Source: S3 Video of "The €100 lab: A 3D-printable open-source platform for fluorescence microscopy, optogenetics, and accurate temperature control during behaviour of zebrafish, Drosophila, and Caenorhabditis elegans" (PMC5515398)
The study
The authors build a low-cost, 3D-printed imaging and stimulation system from a Raspberry Pi computer and colour camera, an Arduino and LEDs, and try it on small model animals.

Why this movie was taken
It is an extra example of the system's fluorescence mode on a live animal. A zebrafish larva expresses GFP in the heart (green); the exact line and age are not given. Excitation is a 410 nm LED angled at 45° with cheap theatre lighting filters for excitation and emission. The camera is RGB, so green and red emission are seen together, and blocking of excitation light is imperfect, so not every colour need be GFP. Single panel, no labels, clock or scale bar. The paper states 42 Hz acquisition for its videos in general; the playback timing and scale of this file are not stated.

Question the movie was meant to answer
Can this low-cost system detect GFP in the heart of a live zebrafish larva, and what can be followed there over time?

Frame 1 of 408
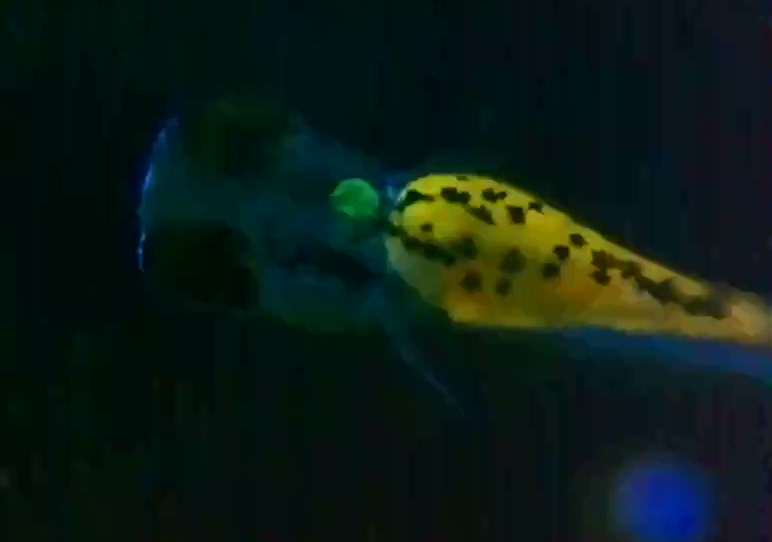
The system is the beating heart of a zebrafish larva, a two-chambered pump just in front of the yolk and behind the eyes. Blood normally returns over the yolk to the atrium, crosses the atrioventricular canal into the ventricle, and leaves through the outflow tract toward the pharyngeal arches. Pacemaker cells at the inflow end start each beat, and in other work larval hearts run at roughly two to four beats per second (PMC8533103, PMC8771564). GFP marks the heart, so changes in the labelled outline should report filling and emptying; GFP brightness is not itself a readout of calcium or voltage.

The heart now stands out as one compact, rounded GFP-positive chamber, brighter along parts of its rim, as expected if labelled wall is seen edge-on. It is probably the ventricle, with the atrium perhaps in the dimmer tissue beside it and toward the yolk: in myocardial reporter lines the thicker-walled ventricle outshines the atrium (PMC8771564). A rounded chamber could be filled or contracted, and one frame cannot fix the phase of the beat.

The strong yolk signal is probably autofluorescence and leaked excitation light rather than GFP, interrupted by melanophores whose melanin absorbs light. The still-large yolk, pigmented eyes and a probable pectoral fin suggest a larva a few days old. Later frames can test whether the chamber contracts rhythmically.

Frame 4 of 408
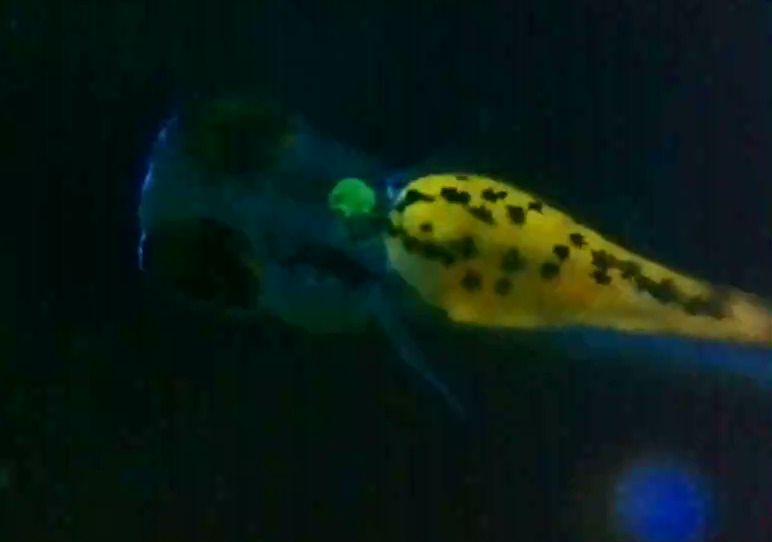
The ventricle is probably completing a contraction within a still body. Over this short interval the wall facing the yolk draws in slightly and the margin facing the dimmer tissue beside it is pulled up, becoming flatter and more uneven, so the labelled outline loses roughly a tenth of its area. The yolk and its melanophores hold position, which points to the heartbeat rather than to swimming or drift. If the file keeps the 42 Hz acquisition rate, three frame steps are about 70 ms, a fraction of a larval beat.

The chamber also looks brighter, by about a sixth, and more evenly labelled. Shortening cardiomyocytes could pack more GFP into each part of the projected wall, or the wall could have rotated toward the camera; video compression, strongest in the first frames, may add to the change. No new GFP can be made and mature this quickly.

Shrinking and brightening together favour contraction over a passive shift driven by atrial filling, but the change is small and one full cycle is needed to be sure.

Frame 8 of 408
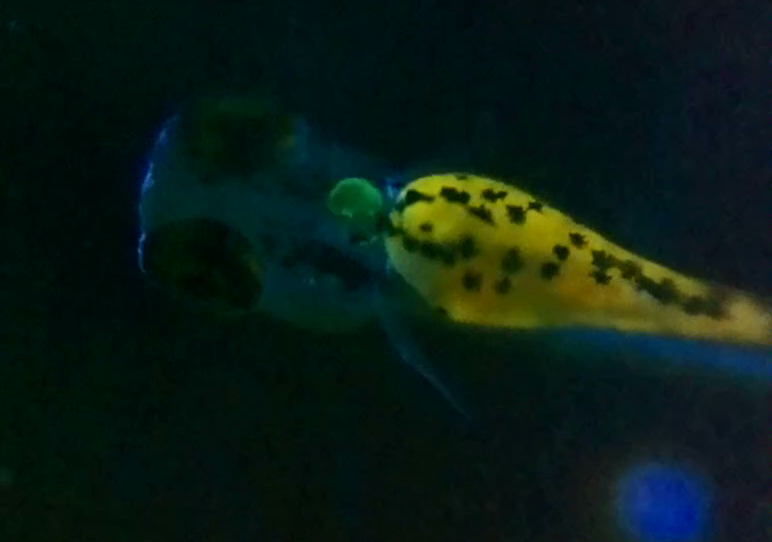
The ventricle is probably filling: the labelled chamber has widened toward the yolk by roughly an eighth and regained a smooth, rounded outline, while the yolk, its melanophores and the fin stay in place. Its centre is about a third dimmer and its rim stands out again, as expected when relaxing cardiomyocytes lengthen and the GFP-bearing wall thins around a larger volume of blood. The incoming blood may add to the dimming, because haemoglobin in zebrafish red cells absorbs in the violet Soret band (PMC9879988), close to the 410 nm excitation. Either way, the change is too fast to be a change in GFP amount.

This supports reading the compact, bright state of the last note as a contracted ventricle.

The faintly labelled tissue beside the chamber, the candidate atrium, now looks narrower and its label is starting to rise, so it may be contracting and emptying through the atrioventricular canal, though its edges are faint. The chamber begins to widen over the previous one or two frames, but most of the dimming and the shift of the boundary toward the candidate atrium fall in the final frame step. Video compression may have held back earlier motion.

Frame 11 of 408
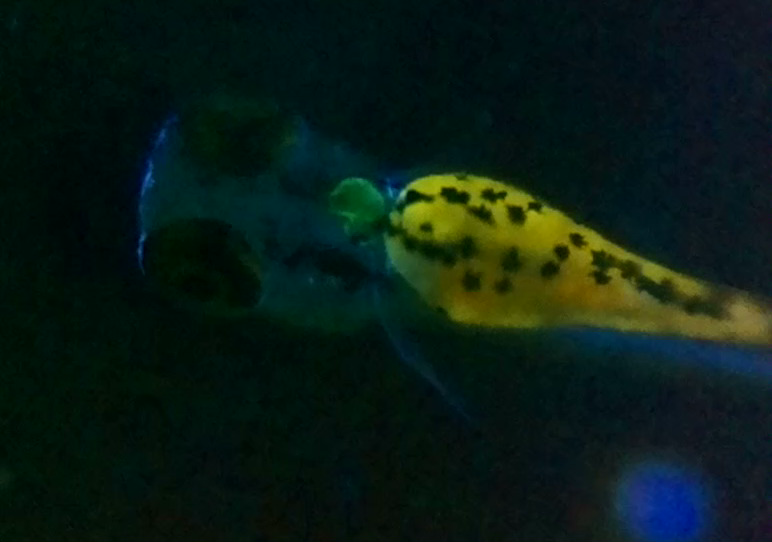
The ventricle has just finished filling and contraction is perhaps only beginning. It keeps widening and dimming for one or two more frames, reaches its largest and dimmest state, and in the latest frame its GFP signal has barely started to rise. Its yolk-facing side stays fully expanded, while its head-facing side near the candidate atrium draws in slightly and its wall stands out as a bright, irregular edge. The chamber is therefore lopsided rather than smaller. Uneven first shortening of the wall could do this, as could the push of the last blood entering or a tilt of the whole heart.

The candidate atrium has brightened over the same frames and its label joins the ventricle more continuously, so it is small and well labelled just when the ventricle is widest. That fits an atrium that has contracted and emptied, in the alternation known from other larval hearts. Its head-facing edge is now easier to see, which may mark the start of refilling, although the ventricular base swinging over it could look similar. The yolk and melanophores hold still, so the motion belongs to the heart.

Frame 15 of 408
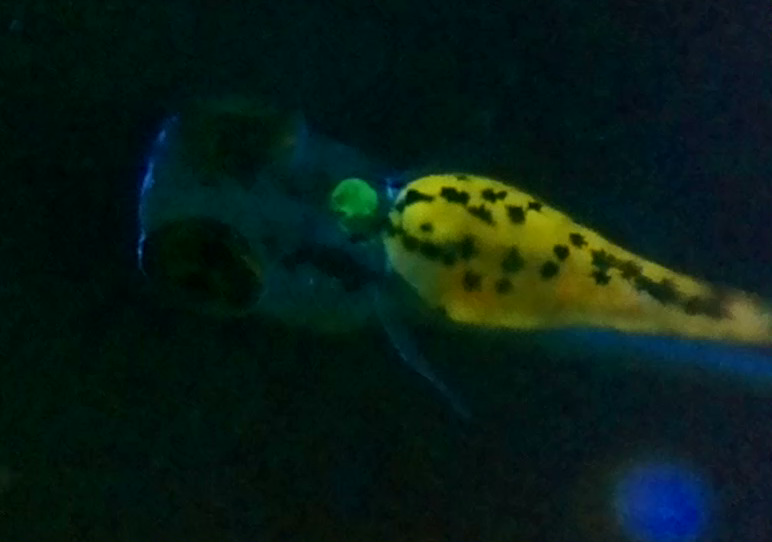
The ventricle is now contracting and probably ejecting blood. The labelled chamber shortens by roughly a tenth across and slightly more toward the candidate atrium, as its yolk-facing wall and the boundary beside the atrium both draw inward, while its outer rim and the yolk stay put. The contraction is progressive: the signal rises with every frame step, slowly at first and then faster, to about half as bright again. It has not yet levelled off, so this is late in shortening rather than its end point. Shortening cardiomyocytes should thicken the wall and concentrate GFP in a smaller projected area. Expelled blood, which absorbs the violet excitation, could also uncover more label, and some tilt may add. The blood itself is not visible.

Beside the bright ventricle, the candidate atrium dims and remains as a rounded bulge, consistent with filling while the ventricle empties.

The same point in the rising phase was passed about 13 frames earlier, near the start of the movie. At the file's 42 Hz rate that is a little over three beats per second, but playback timing is uncertain and further cycles are needed.

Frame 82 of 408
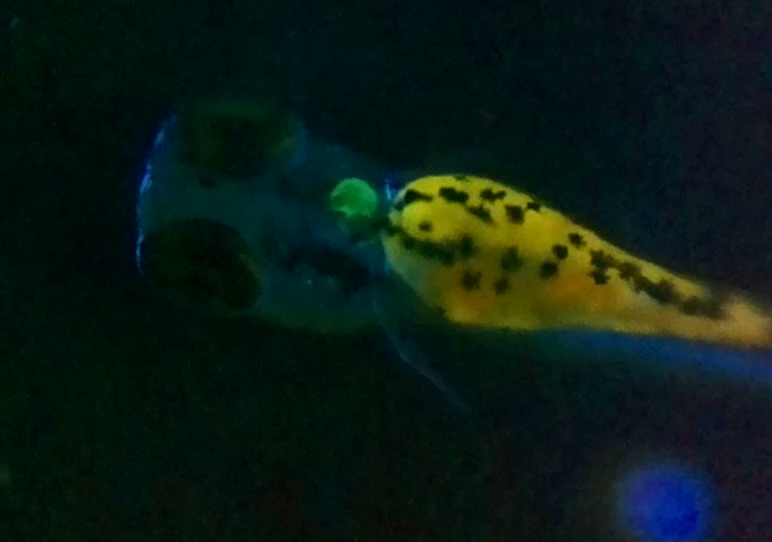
The heart keeps a steady beat, and the ventricle returns close to its earlier contracting state: fairly compact, brightening, and matching in size and GFP signal to within about a tenth. The five relaxations since the last note come 13.3 to 13.7 frames apart, about three beats per second at 42 Hz, typical of larvae in other work. No beat is skipped, so the pacemaker and its link to the ventricle look regular. The larva does not swim, and its head has only crept forward by a small fraction of the ventricle's width. GFP shows no obvious bleaching.

Through the latest beat, the ventricle tightens and brightens, stays compact for several frames, then relaxes, widening toward the yolk as its GFP signal dims, before contracting again. Brightness and size change in opposite directions once more, as wall thickening and thinning would predict, with blood in the chamber a possible second cause. The dim candidate atrium looks fuller beside the compact ventricle and narrower and better labelled beside the expanded one. This fits alternating chambers driven by conduction delayed at the atrioventricular canal, although overlap could contribute.

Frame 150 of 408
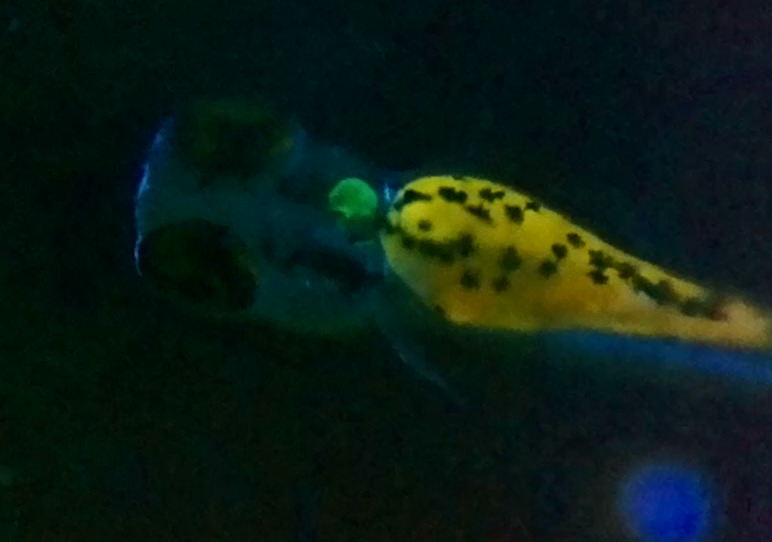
The heart keeps the same beat: five cycles after the last note, the ventricle has returned to nearly the same partly contracted shape, with similar size and GFP signal and the same uneven edge beside the candidate atrium. Across the latest cycle it tightens and brightens over about five frames, stays compact for about five, widens and dims within two to three, and remains wide for about four before contracting again. Filling is therefore roughly twice as fast as contraction, which suggests that something pushes blood in rather than the ventricle simply relaxing.

The five beats average 13.6 frames with none skipped, which supports a stable pacemaker rate near three per second at 42 Hz. Similar GFP at matching phases argues against marked bleaching, and similar filled and compact shapes suggest no gross loss of pumping.

The candidate atrium is a dim bulge beside the compact ventricle and becomes smaller and better labelled as the ventricle widens. This fits atrial contraction filling the ventricle, though overlapping tissue remains possible. The pectoral fin shows no clear stroke, so the larva remains at rest.

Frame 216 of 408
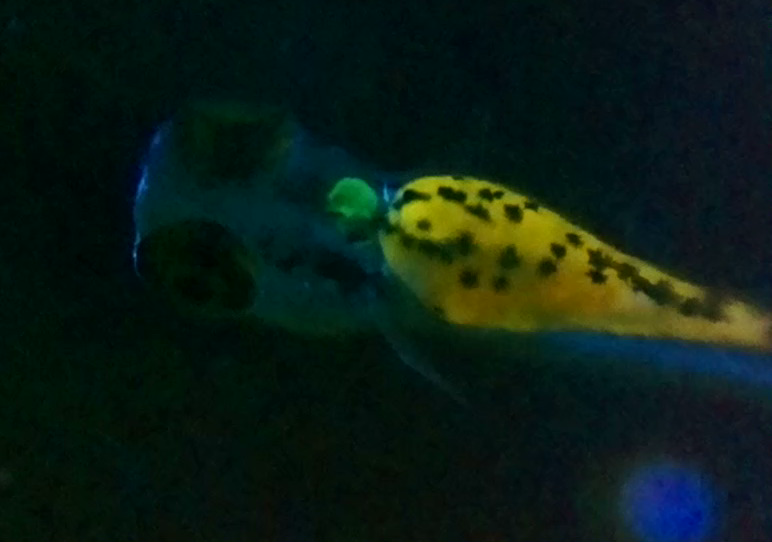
The heart continues beating with no clear change of state. Five cycles after the last note, the ventricle is back near the same partly contracted shape, still uneven where it meets the candidate atrium. Those five beats average about 13.2 frames and the latest lasts about 13, slightly shorter than before, so the pacemaker sets just over three beats per second if 42 Hz applies. No beat is skipped.

The latest cycle suggests how the ventricle fills. It stays compact and strongly labelled for about four frames, then becomes wide and dim within two to three, while the candidate atrium becomes smaller and its label brightens and joins the ventricle more continuously. In other larval hearts atrial contraction, rather than passive filling, is the main source of ventricular filling (PMC8771564), and such a push could explain this quick widening, with passive recoil perhaps helping. The same abrupt widening occurs in each beat since the last note, so video compression is unlikely to have created it.

GFP at matching phases remains similar, so the label has not obviously bleached. The still fin and the absence of body jerks again confine the beat-scale motion to the heart.

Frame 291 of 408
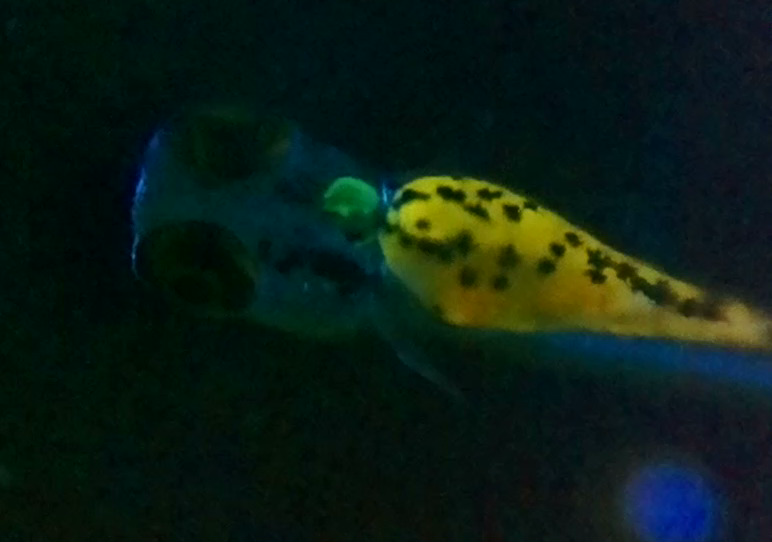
The ventricle is entering relaxation and beginning to refill, with no clear change in how the heart works. It is wider than in the last note, its signal has fallen sharply from the plateau of the preceding frames, and the wall farthest from the candidate atrium stands out as a rim. This is a later point in the beat rather than lasting dilation. Within the latest beat it was wide and dim for about four frames, tightened and brightened over the next four or five, stayed compact for about five, then began to widen again.

The six beats since the last comparable relaxation average about 13.6 frames, so pacemaking near three beats per second at 42 Hz is maintained, and each beat is present.

The ventricle still reaches a bright, compact state, arguing against marked GFP bleaching or failing contraction. The candidate atrium is at its dimmest and fullest while the ventricle is compact, and its label starts to rise again just as the ventricle begins to dim. This suggests that atrial contraction begins together with ventricular filling. The yolk and fin show no clear movement at the pace of the beat.

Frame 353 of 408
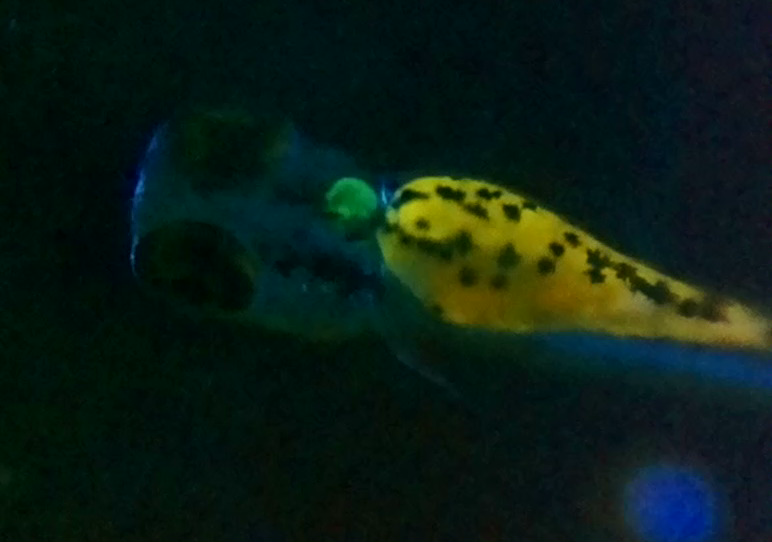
The heart is still beating normally, and the ventricle is now about midway through its contraction: it is a little narrower than in the last note and its GFP signal has risen about halfway from its dim to its bright level, but it is not yet at its most compact. This is a difference of phase, not a lasting change in size.

Over the latest beat the ventricle stays compact for about five frames, widens and dims within two to three, stays wide for some four, then tightens again. The candidate atrium is a fuller dim bulge beside the compact ventricle and smaller and better labelled beside the wide one, which again suits atrial contraction driving the quick filling, with elastic recoil perhaps helping.

The beats in this stretch are slightly longer, averaging close to 14 frames with one of about 14.5, against about 13 near frame 216. That is a slowing of roughly 5%, without a skipped beat. It could be ordinary drift of the pacemaker, for instance from autonomic input or temperature, or uneven camera timing; nothing here separates them. The compact ventricle still labels strongly, giving no sign of marked bleaching or of light exposure weakening the beat.

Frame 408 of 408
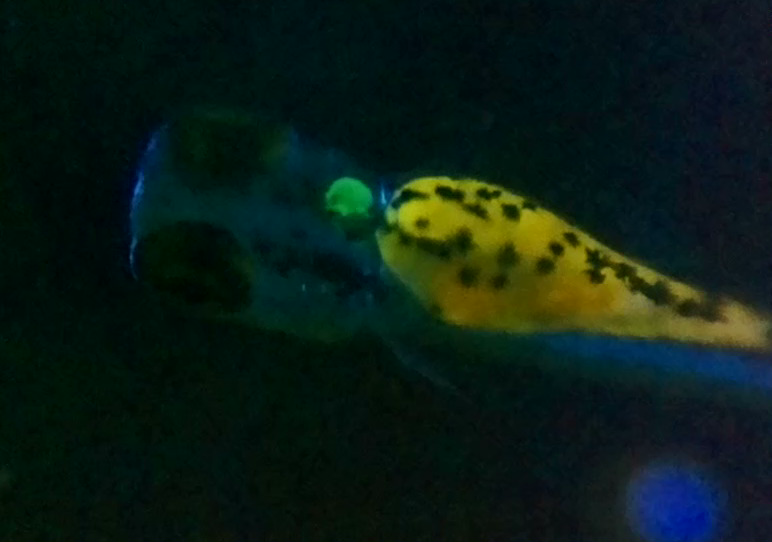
The ventricle ends the movie near full contraction, probably ejecting blood. It is slightly narrower than in the last note, by less than a tenth, and about a fifth more strongly labelled, mostly because its yolk-facing wall has drawn inward while its head-facing side holds. This repeated one-sided shortening could mean the head-facing side is better anchored, perhaps near the outflow tract, though tilt could contribute. The candidate atrium is again a dim bulge alongside, as expected if it refills during ventricular contraction.

In the final beat, the ventricle stays compact, widens and dims within two to three frames, stays wide for about four, then tightens and brightens over roughly five. The beats since the last note average just over 13 frames, so the slight slowing has reversed and pacemaking is a little above three per second if 42 Hz applies.

GFP reports the ventricle's rhythm and changing shape to the end, with no obvious bleaching or weakening. The contracted ventricle is even about a tenth brighter than in the first beats. The body has crept slowly and probably rolled slightly, and the yolk also brightens, so a small loss of GFP could be hidden. Conduction, blood flow and pumped volume remain inferred or unmeasured.

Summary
The larval heart pumps blood by alternating contraction of two chambers. In other larval hearts, pacemaker cells start each beat at the inflow end, and delayed conduction at the atrioventricular canal makes the atrium contract before the ventricle. GFP marks mainly one chamber, probably the ventricle. It becomes compact and bright as it contracts (frames 4, 15, 408) and wide and dim as it fills (frames 8 to 11). Its outline shortens by about 15% both across and toward the atrium, less than the roughly 25% reported for ventricular diameter in other larvae (PMC8771564), perhaps because of the oblique view.

Thirty relaxations occur in 408 frames, on average 13.5 frames apart (range 13.1 to 14.5), with no skipped beat or long pause. At 42 Hz that is about three beats per second over 9.7 s, though playback timing is unstated. The rate wanders by about 5%, slowest around frames 300 to 346. The fainter candidate atrium brightens as the ventricle dims, once per beat throughout. The heart shows no clear weakening. The larva does not swim, but its body creeps headward through the whole movie, the head more than the front of the yolk, which suggests a slight roll.

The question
The movie answers the detection question clearly: GFP in the living heart stands out from the surrounding head tissue throughout, including frames 1, 82 and 408. Ventricular rhythm and shape change can also be followed, with contrasting states in frames 11 and 408 and steady repetition in every beat. No bleaching appears by frame 408; the contracted ventricle is about a tenth brighter than at the start. The yolk brightens too and the body shifts, so a small loss could be masked.

The rest is answered partly. Atrial motion is faint, though its timing opposite to the ventricle can be measured, and absolute rate depends on the unstated playback timing. Pumped volume cannot be calculated without a scale, and blood flow and conduction are not visible. The yolk is bright without being a known GFP source, so anatomy and heartbeat help identify the cardiac signal. A non-transgenic sibling would confirm it.

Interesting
First, brightness changes more than shape alone predicts. If contraction only packed the same GFP into a smaller area, the total signal should stay level, yet it rises by about 45% from the filled to the contracted state. Haemoglobin in zebrafish red cells absorbs in the violet Soret band (PMC9879988), close to the 410 nm excitation, so blood in the filled chamber may shade the label; tilt and camera response could also contribute. I am confident of the rise, not of its cause. Repeating the recording with 488 nm excitation, or in larvae lacking red cells, would test it.

Second, the ventricle is much brighter than the candidate atrium. In a myocardial reporter line this was attributed to the thicker ventricular wall (PMC8771564); the promoter here could also favour ventricular cells, or the ventricle could lie nearer the camera. Identifying the line, then confocal imaging with chamber markers, would separate these.

Third, the ventricle fills about twice as fast as it contracts: most of the dimming takes one to two frames, most of the brightening about three. The candidate atrium starts to brighten together with the quick filling, as expected if atrial contraction drives it. Elsewhere atrial contraction is the main determinant of ventricular filling (PMC8771564). An anchored outflow end could explain the one-sided wall motion. I am confident of the asymmetry in time, less of the mechanism. Fast light-sheet imaging of both chambers and red blood cells would test it.

